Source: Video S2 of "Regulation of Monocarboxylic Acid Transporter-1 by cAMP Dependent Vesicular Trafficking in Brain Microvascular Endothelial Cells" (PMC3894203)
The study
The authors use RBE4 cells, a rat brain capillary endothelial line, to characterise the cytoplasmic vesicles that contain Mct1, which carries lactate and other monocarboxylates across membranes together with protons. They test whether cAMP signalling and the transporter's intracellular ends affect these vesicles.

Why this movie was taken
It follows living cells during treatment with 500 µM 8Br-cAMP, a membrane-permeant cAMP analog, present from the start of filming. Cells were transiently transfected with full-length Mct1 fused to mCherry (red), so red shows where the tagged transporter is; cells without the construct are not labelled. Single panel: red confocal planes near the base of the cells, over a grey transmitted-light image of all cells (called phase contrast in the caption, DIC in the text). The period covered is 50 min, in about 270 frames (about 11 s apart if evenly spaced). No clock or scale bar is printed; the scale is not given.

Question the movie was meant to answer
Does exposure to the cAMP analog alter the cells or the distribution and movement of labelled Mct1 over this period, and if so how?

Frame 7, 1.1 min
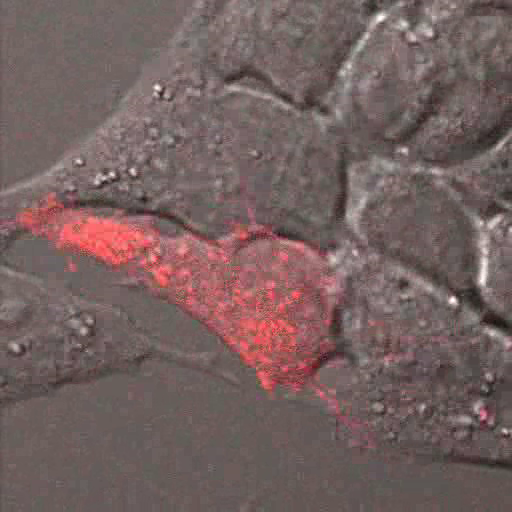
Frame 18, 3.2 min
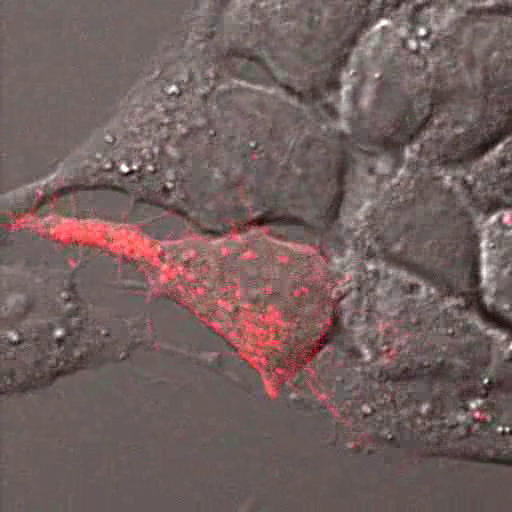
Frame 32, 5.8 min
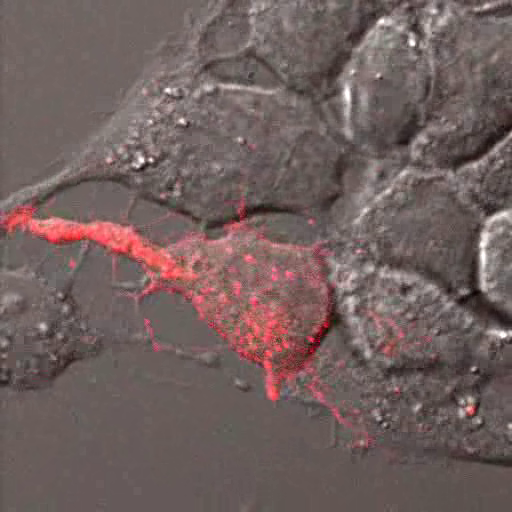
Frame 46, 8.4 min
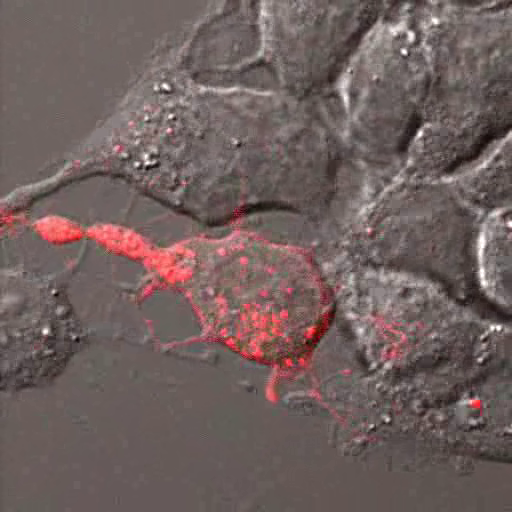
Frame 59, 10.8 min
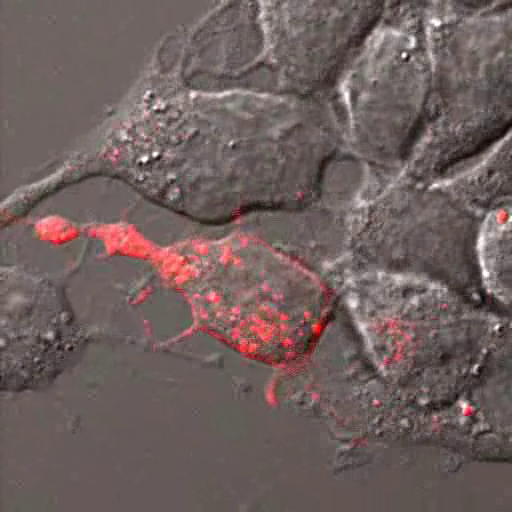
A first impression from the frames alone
Fast, shared retraction opens gaps in an endothelial island under a signal that usually tightens endothelium. Seen: contacts loosen from about 1.1 min. By 5.8 min several cells, with and without the construct, have drawn in their margins, leaving fine fibres, and by 16.9 min the island is a set of rounded bodies joined by strands. Known: cAMP often strengthens endothelial barriers through Epac/Rap1, whereas PKA inhibition of RhoA can round or stellate other cell types. Inference: RBE4 cells may respond more like stellating glia, with loss of stress fibres and adhesions outweighing junction strengthening. Against a cAMP cause, onset follows within seconds of the focus disturbance at 0.9 min, so mechanical, thermal, medium or light stress could be the trigger.

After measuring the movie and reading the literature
Brain vessel cells pull apart under cAMP
In one film, at least five of about nine rat brain vessel cells pull in their edges over minutes and leave threads and gaps; the authors already describe and picture this, and without an untreated film it cannot be firmly pinned on the cAMP drug.

The decisive tests are missing: there is no vehicle film, no baseline before the drug, no dark control and no pathway test of cell shape. What follows describes one field in one movie.

The cells do pull apart. Of about nine cell bodies, five clearly withdraw a margin: the labelled cell, its upper, right and lower-left neighbours, and the top cell. Two were tracked in numbers. The labelled process thins from about 42 to 24 pixels by frame 22, and the upper neighbour's margin withdraws about 35 pixels by frame 32. Drift on a substrate line is about 3 pixels through frame 15. Gaps open in sequence: the upper-right hole appears near frame 59 and still grows at the end. Two of four texture-based gap measures were uninformative, because strands and membrane count as cell.

The first reader placed onset just after the blurred frame 6. The neighbour's margin was already moving in frames 1 to 5, at 1.65 pixels per frame against 1.84 afterwards, so the jolt is unlikely to have started it. That rests on one margin; the labelled process thins only from frames 9 to 11. The early motion also weakens the drug explanation, since some of it may predate the analog or come from its addition.

The analog remains the likeliest cause, at about 60%. Cells without bright label respond, and the authors call the response typical. High cAMP from edema toxin shrinks human brain endothelial cells, and ExoY-made cAMP opens gaps in lung endothelium. Loss of RhoA-driven tension is an analogy from prostate cells, untested here. Handling stress is a fair rival; phototoxicity is less likely. Video S1 does not help: the cell keeps its shape by eye, but only 7 of 14 and 8 of 14 edge readings stayed within 10 pixels, and the optics differ.

The apparent conflict with barrier tightening is softer than it looks. 8-bromo-cAMP tightens intact venules and another analog improves brain endothelial junctions over days, but these cells were subconfluent, replated 3 to 8 hours before, and the authors say junctional structure was not well modelled. A stained group in Figure 1 also has gaps.

The paper reports the event. It says the cell responds by 'rapidly detaching from neighboring cells, rounding up', and Figure 6A shows this same field at 0, 5 and 40 minutes, neighbours included. What is left is a count of neighbours and the early motion of one margin. The finding is confirmed, already published, and uncontrolled as to cause.

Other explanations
1. Handling at drug addition (shear, cooling, buffer change). About 25%. For: one margin moving from frame 1, no vehicle control, cells replated 3-8 h earlier. Against: progressive for tens of minutes with no recovery by 50 min. 
2. Phototoxicity. About 8%. For: repeated laser scanning, no dark control. Against: early onset; cells without bright label retract too. Video S1 does not settle it. 
3. Focus or stage disturbance at frame 6 as sole trigger. Below 5%. Against: the neighbour's margin moves before it (1 margin). For: labelled process thins only after it. 
4. Ordinary migration or cell division. About 3%. Against: several cells at once, in different directions. 
5. Image artefact. Excluded as main cause.

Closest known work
Nearest: PMC3894203 (source, opened): same movie, detachment and rounding reported and pictured. Left as new: only a count of neighbours and the pre-frame-6 motion of one margin. 
Nearest independent: PMC12555787 (passages opened): edema toxin, an adenylate cyclase, disrupts F-actin and halves cell area at 4 h in human brain endothelial cells, via Rac1 and cofilin; differs in toxin, hours, added cAMP-independent signalling. 
PMC11444506 (passages opened): ExoY-made cAMP opens gaps in lung microvascular endothelium through PKA and tau. 
PMC3510439 (passages opened): PKA-RhoA rounds and branches LNCaP cells within 1 h; not endothelium. 
PMC7014765 (passages opened): 8-CPT-cAMP improves brain endothelial junctions; 6-day treatment disrupts them. 
PMC4623601 (passages opened): 8-bromo-cAMP tightens rat venules in vivo; opposite outcome. 
PMC4263239 (passages opened): beta-adrenoceptor cAMP slows dermal endothelial migration; no rounding in passages seen.

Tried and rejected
Focus jolt as sole trigger: not supported, one margin moves before it. Stage drift: rejected, about 3 px against about 25 px by frame 15. Video S1 as a stable negative control: rejected, only 7 of 14 and 8 of 14 edges within 10 px; my earlier draft overstated it. Labelled-cell area: threshold-dependent. Gap-texture boxes: two of four uninformative because strands and membrane count as cell. Red-spot and right-contact fiducials: jumped, not used. Granules remaining mobile as a sign of viability: not measured, dropped. 'Unlabelled' means no bright signal; faint red puncta appear in the upper and right neighbours, so lack of construct is not proven. Search for older RBE4 F-actin/cAMP work returned no matching open copy.

